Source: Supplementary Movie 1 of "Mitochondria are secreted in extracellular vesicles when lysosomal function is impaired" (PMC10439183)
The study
The authors work with mouse embryonic fibroblasts (MEFs) and mouse hearts, and ask what cells do with mitochondria when breakdown in lysosomes is compromised. One tool is deletion of Rab7, a small GTPase on late endosomes/multivesicular bodies that is needed for their fusion with lysosomes.

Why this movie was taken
It is the live-imaging companion to still images of fixed cells. It shows a Rab7-/- MEF, transiently transfected about 24 h earlier with CD81-GFP (green; CD81 is a membrane tetraspanin used as a marker of vesicles of endosomal origin) and mPlum-mito3 (red; labels mitochondria). No drug treatment is stated. Single panel, merged colours. Spinning-disk confocal z-stacks, 100x oil objective, processed by 3D deconvolution; one image every 20 s from 0 to 160 s (9 frames). No clock or scale bar is visible in the frames seen.

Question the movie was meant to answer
How do CD81-GFP-positive vesicles and mitochondria behave relative to each other over time in a living cell that lacks Rab7?

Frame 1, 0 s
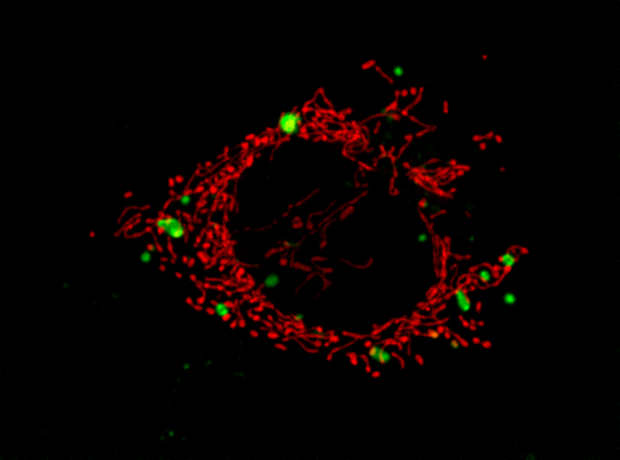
This fibroblast lacks Rab7, which late endosomes (multivesicular bodies) normally need in order to fuse with lysosomes. In normal cells, damaged mitochondria reach lysosomes by autophagy or inside endosomes; in fibroblasts, stressed mitochondria can enter Rab5 endosomes that mature to Rab7 ones [PMC5290275]. Without Rab7, mammalian autophagosomes can still fuse with lysosomes but mature poorly [PMC6262614]. With degradation impaired, the question is whether mitochondrial material enters CD81-bearing compartments, and where those go.

At the start, the mitochondria, labelled by mPlum-mito3, crowd around the unlabelled nucleus, with a few dimmer tubules crossing it, probably above or below. Long tubules mix with short rods and spheres, so the network is partly fragmented but not collapsed. CD81-GFP marks about a dozen conspicuous bodies, several wider than a mitochondrion, consistent with enlarged endosomes, though overexpression could contribute. Some carry CD81 alone. The large bodies at the cell's left end and upper margin overlap mPlum where mitochondria are dense, so tubules passing over or under them may explain it. The lower-margin body has a rounded mPlum spot at one end and a tubule crossing it. Smaller mPlum fragments with CD81 lie in the lower right, and one at the left end has CD81 at its edge beside a CD81-only vesicle. Shared movement would support association, though not prove enclosure. Faint CD81 haze beside the nucleus on its upper right may be the Golgi.

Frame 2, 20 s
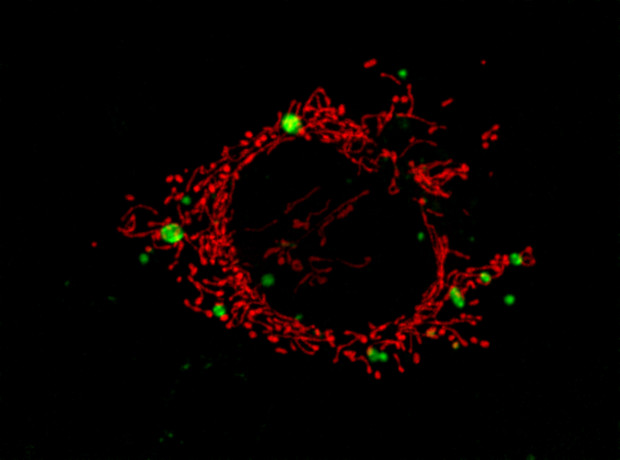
The CD81 compartments prove to be deformable, mobile organelles. At the left end, the large body goes from an irregular, two-lobed outline to a nearly round one in 20 s. It may have rounded up after two touching endosomes fused, or one pliable endosome may have relaxed or turned; a single interval cannot separate these. The mPlum within its outline rearranges together with the surrounding tubules, is no denser than they are and runs on into them, so mitochondria lying across the endosome explain it as well as carried material would.

The body on the lower margin now looks like two touching CD81 vesicles. The mitochondrial tubule that crossed it at 0 s has pulled away, so that part of its earlier overlap was a neighbour; the rounded mPlum spot at the other end stays, and is the better candidate for held material. The upper body still overlaps mPlum, but tubules enter its outline from above and below. In the right-hand extension, the outermost CD81 body shifts outward beside a looped mitochondrion, while a CD81-only vesicle nearby stays put. Mitochondria rearrange locally without collapse, and no release is visible.

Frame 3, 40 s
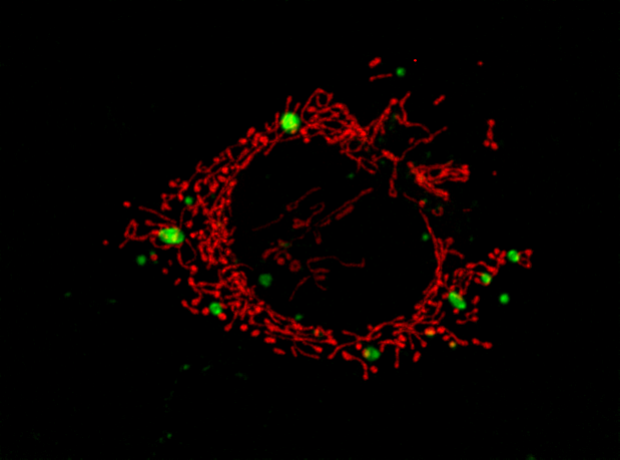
The large CD81 compartment at the cell's left end is pliable: having rounded up by 20 s, it is now stretched into an oval without leaving its place. This weakens the idea that it rounded because two endosomes fused, and fits one soft endosome being pulled by motors, squeezed by neighbours or turning. The mPlum across it rearranges again as the tubules around it shift and loop, some running straight into its outline, so it need not be cargo. The upper body tells the same story: two mitochondrial strands that stick out beyond its edge continue across it.

On the lower margin, the two touching CD81 vesicles now appear as one body, through fusion or one moving over the other. Its rounded mPlum spot stays at the same end while nearby mitochondria rearrange; with the crossing tubule gone, a tethered or partly enclosed fragment is likely, though the spot still bulges past the CD81 outline.

At the left end, a small mPlum fragment lies between two faint CD81 specks, just inward of a CD81-only vesicle. In the right-hand extension, the outermost CD81 body and the CD81-only vesicle edge inward, so there is no sustained outward transport and no visible release.

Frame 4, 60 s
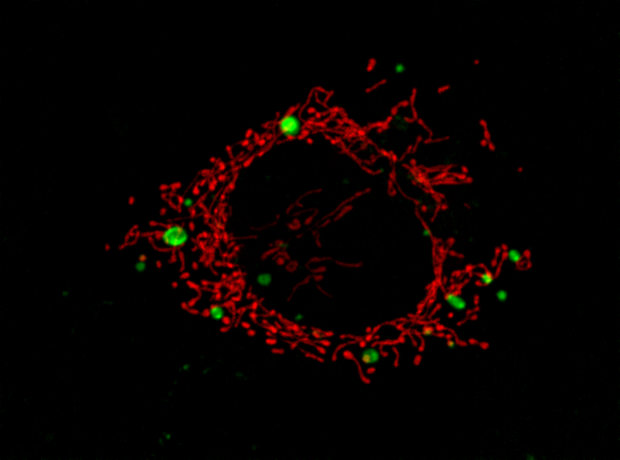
The most informative change is at the cell's left end, where a small mPlum-positive fragment now coincides with CD81 signal just above a CD81-only vesicle. A fragment has lain near that vesicle with CD81 at its edge since the start, and at 40 s it sat farther in between faint CD81 specks. If it is the same one, it has moved back outward and its CD81 has come to lie over it, as wrapping or capture by a small endosome would produce. Similar fragments lie nearby, however, and 20 s sampling leaves its identity uncertain.

The large CD81 compartment rounds up again, so its shape changes are reversible, as expected of a soft endosome pushed or pulled by its surroundings. The mPlum over it is now sparser than in the surrounding cytoplasm and partly a thin tubule crossing it, which argues against a packed mitochondrial cargo. In the upper body, overlap has moved to the side touching mitochondria. The lower-margin body is firmer evidence: its mPlum spot shifts around and now lies wholly within the CD81 outline, separate from the bent tubule nearby. No release is visible.

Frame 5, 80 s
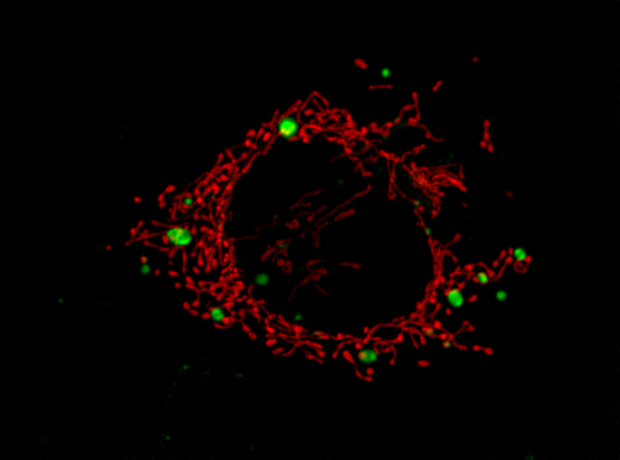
Small mitochondrial fragments and CD81 are staying together, as expected if some CD81 compartments hold mitochondrial material. At the cell's left end, the double-positive fragment persists beside its CD81-only vesicle, so the 60 s overlap was not momentary. The two have not merged and drift only slightly. Two small double-positive fragments in the lower right also persist.

The large left-end compartment stretches into an oval again and shifts slightly inward. mPlum within its outline stays sparser than around it and partly continues as a tubule outside, so crossing mitochondria remain the simpler reading. The lower-margin body likewise keeps its mPlum, now at one end. In the upper body, overlap has moved to the lower side, as neighbouring mitochondria change their contacts or the body turns.

Transport is not coordinated across the cell. The outermost right-hand body edges outward, and the elongated innermost one there begins to round up. A CD81-only vesicle at the upper periphery shifts sideways along the margin and slightly inward; a mitochondrial rod beside it shifts the same way by a similar amount, so the surrounding cytoplasm may be carrying both rather than a motor on the vesicle alone. No release is visible.

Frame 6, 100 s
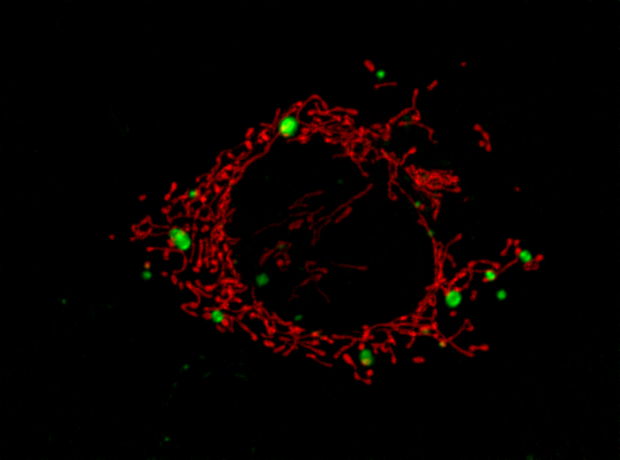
The clearest sign yet that a CD81 compartment carries mitochondrial material comes from the lower-margin body. Its long axis swings by roughly 70°, and its mPlum cap swings with it, staying at one end. A tubule merely crossing it would be unlikely to follow that turn, although a firmly tethered fragment could.

Other contacts look like coupling rather than uptake. In the right-hand extension, the outermost CD81 body and its inner neighbour shift outward along with the mitochondrial strand they touch, while the CD81-only vesicle beside them stays put. That suggests tethering or a shared microtubule track. The innermost body there has become nearly round. At the left end, the double-positive fragment and its CD81-only vesicle shift together without merging, so they may be linked.

The small CD81 vesicle at the cell's upper left, which had stayed in place, sets off along the network toward the upper margin and abuts a mitochondrion. The large left-end compartment elongates and tilts again, and its mPlum is now faint and mostly near its outward edge. No release is visible.

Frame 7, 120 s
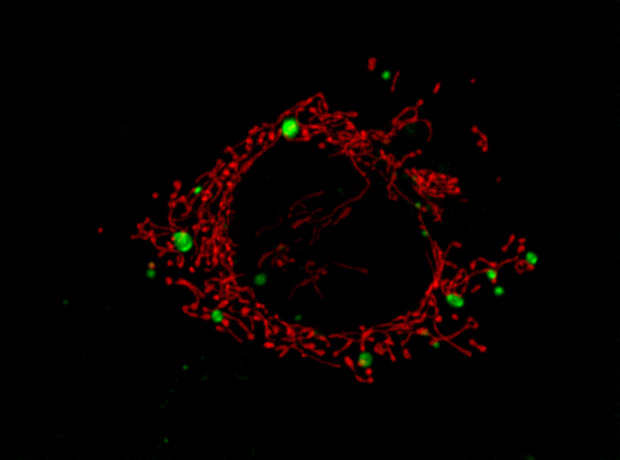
CD81 compartments keep moving, and their mitochondrial contacts separate into lasting and changing ones. In the lower right, one small double-positive spot has resolved into a CD81 vesicle beside what looks like a mitochondrial tip, so it may be contact rather than enclosure. The other still overlaps.

The lower-margin body becomes rounder yet keeps its mPlum cap near one end, consistent with enclosed or firmly tethered material. At the left end, the double-positive fragment and its CD81-only partner move inward together without merging, strengthening the case that they are linked.

In the right-hand extension, the innermost large compartment flattens back into an oval with a CD81-rich rim and dimmer interior, as expected of a membrane-bound endosome; mitochondria only touch its upper side. The outermost body edges farther outward while its inner neighbour barely moves, so their shared shift at 100 s did not continue. As it advances, the outermost body stays against its looped mitochondrion but has moved from the loop's inner side round toward its outer side, so the two slide past each other while in contact. The small upper-left vesicle continues along the network and looks stretched in its direction of travel, as if pulled. No release is visible.

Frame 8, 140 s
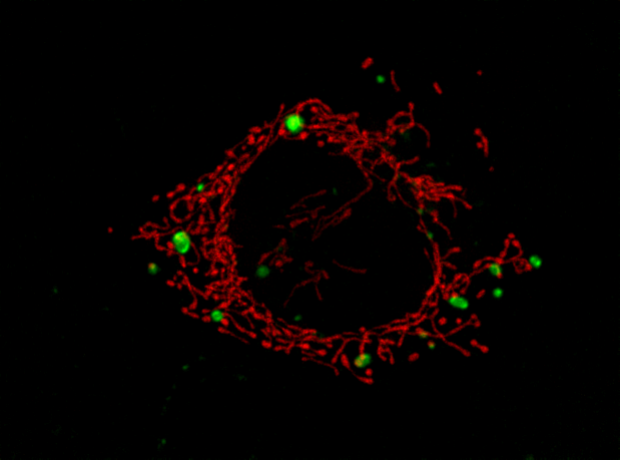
A CD81 compartment changes size: in the right-hand extension, the inner neighbour of the outermost body, compact and bright until now, becomes about a third wider and dimmer, with a dark centre, while its total CD81 signal hardly changes. That fits the same membrane spread over a swelling endosome, though flattening or a change in height would look alike. A mitochondrial strand lies along it.

At the cell's left end, the double-positive fragment and its CD81-only partner, which had kept separate while moving together, now appear as one CD81 body with an mPlum cap at its upper edge. They may have fused, or the vesicle may be wrapping the fragment, but one sliding over the other would look the same in a projected stack; only persistence will tell.

In the lower right, the vesicle that lay beside a mitochondrial tip at 120 s overlaps mPlum again and is clear of the tubule, so it may hold a fragment after all. The lower-margin body elongates and tilts with its mPlum still at one end; a second overlap appears where a tubule from the network reaches its upper side.

The innermost and outermost right-hand bodies edge outward. A compact mitochondrial cluster nearer the nucleus puts out tubules again, as earlier in the movie, probably along microtubules. No release is visible.

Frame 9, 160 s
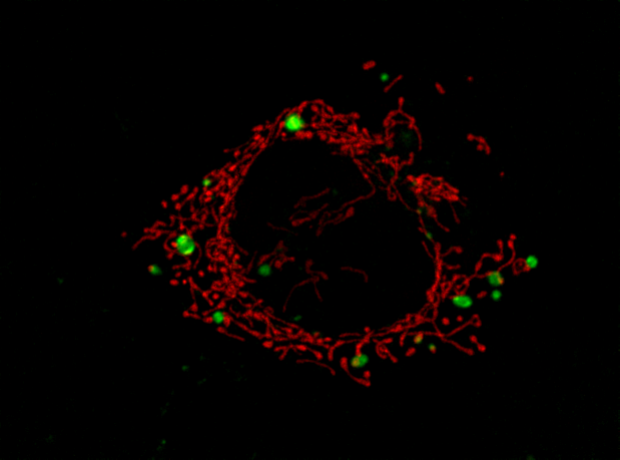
By the last frame a few CD81 compartments hold mitochondrial signal in stable associations, with no visible release. At the left end, the joined double-positive body persists as a unit, but its mPlum cap has swung from the upper to the outward edge. That supports firm attachment or partial enclosure over one organelle sliding past another, although the cap remains at the rim, so complete uptake is not shown. The lower-margin body again keeps its mPlum at one end, the longest-lasting association in the movie, while a tubule's tip still abuts it. The large left-end compartment rounds up once more and, with the mitochondria beyond it, shifts inward.

In the right-hand extension, the inner neighbour widens and dims further, to well over one and a half times its width at 120 s, with no loss of total CD81 signal. Continued swelling is the likeliest reading; bursting or secretion would have lost signal. It closes on the CD81-only vesicle without clearly fusing, and the outermost body moves slightly back inward. Elsewhere, the small vesicle at the upper left ends its run along the network overlapping mPlum, and the fanned mitochondrial cluster compacts again, so that extension was not sustained.

Over 160 s, this Rab7-deficient cell retains probable mitochondrial cargo in or on some CD81 compartments; its eventual fate lies beyond the movie.

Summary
In this fibroblast, deleting Rab7 should impair fusion of late endosomes with lysosomes, leaving CD81 compartments that may hold undegraded cargo. At 0 s about a dozen conspicuous CD81 bodies, several wider than a mitochondrion, sit among a partly fragmented mitochondrial network. The large left-end body alternates between round and oval (20-160 s), suggesting a soft organelle pushed or pulled by its surroundings. The lower-margin body appears to join a touching vesicle by 40 s and keeps an mPlum spot at one end throughout, which swings with it at 100 s. At the left end, an mPlum fragment lies near a CD81-only vesicle from the start, is overlaid by CD81 from 60 s, travels with the vesicle, and appears as one body with it at 140-160 s.

In the two largest bodies, mPlum is mostly tubules passing over or under: from 60 s it is sparser there than around them. In the right-hand extension, the outermost body works outward by about twice its width until 140 s, sliding round a ring-shaped mitochondrion, while its inner neighbour widens about 1.7-fold and dims (120-160 s) without losing total CD81 signal, probably by swelling. A small upper-left vesicle runs along the network from 80 s. Movement is otherwise mixed in direction; the left end drifts inward late. The network remodels without collapse, and no release is visible.

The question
Partly. Some CD81 vesicles and mitochondrial fragments move together, while others carry CD81 alone or meet mitochondria only briefly. The best evidence is the lower-margin body (0-160 s), especially its turn at 100 s, then the left-end pair (60-160 s) and the small double-positive spots in the lower right, although one looked separated at 120 s. This supports lasting association and probably some cargo. It does not prove enclosure: the merged projection cannot separate inside from attached, and the caps often lie at a rim. Nor is general recruitment shown: about 60-80% of CD81 bodies touch mPlum in any frame, close to the two-thirds expected if they were placed nearby at random in so dense a network. Complete uptake and secretion are not seen. CD81 alone does not fix identity either, since in HeLa cells it behaves more like the surface tetraspanin CD9 than like endosomal CD63 [PMC8289845]. Without a wild-type cell, the movie cannot attribute this behaviour to Rab7 loss.

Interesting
1. Mitochondrial signal often occupies one end of a CD81 body (lower margin, 0-160 s; left end, 140-160 s). This could be unmixed cargo, incomplete engulfment or a membrane contact site. The pattern is fairly secure, its cause is not. Correlative electron microscopy, with an outer-membrane marker added, would distinguish these.

2. Faint CD81 specks lie beyond the network, notably a beaded row below the cell's left side. Some stay fixed for 160 s, while others creep steadily away from the cell. They could be vesicles deposited on the substrate, endosomes in thin unlabelled cytoplasm, or tetraspanin-rich membrane on retraction fibres, where fibroblasts form migrasomes [PMC10120322]. Confidence in their origin is low. A plasma-membrane dye and a pH-sensitive CD81 reporter would show where they lie and whether release occurs.

3. One mitochondrion beside the outermost right-hand CD81 body is a loop or ring for the whole movie, most clearly closed at 60-160 s, so it is probably not a chance crossing of tubules. Donut-shaped mitochondria are linked in osteoblasts to production of mitochondria-derived vesicles and their secretion [PMC11371665]. Confidence is good for the shape, low for any link to secretion or stress here. Membrane-potential and redox probes in wild-type and Rab7-/- cells would test this.

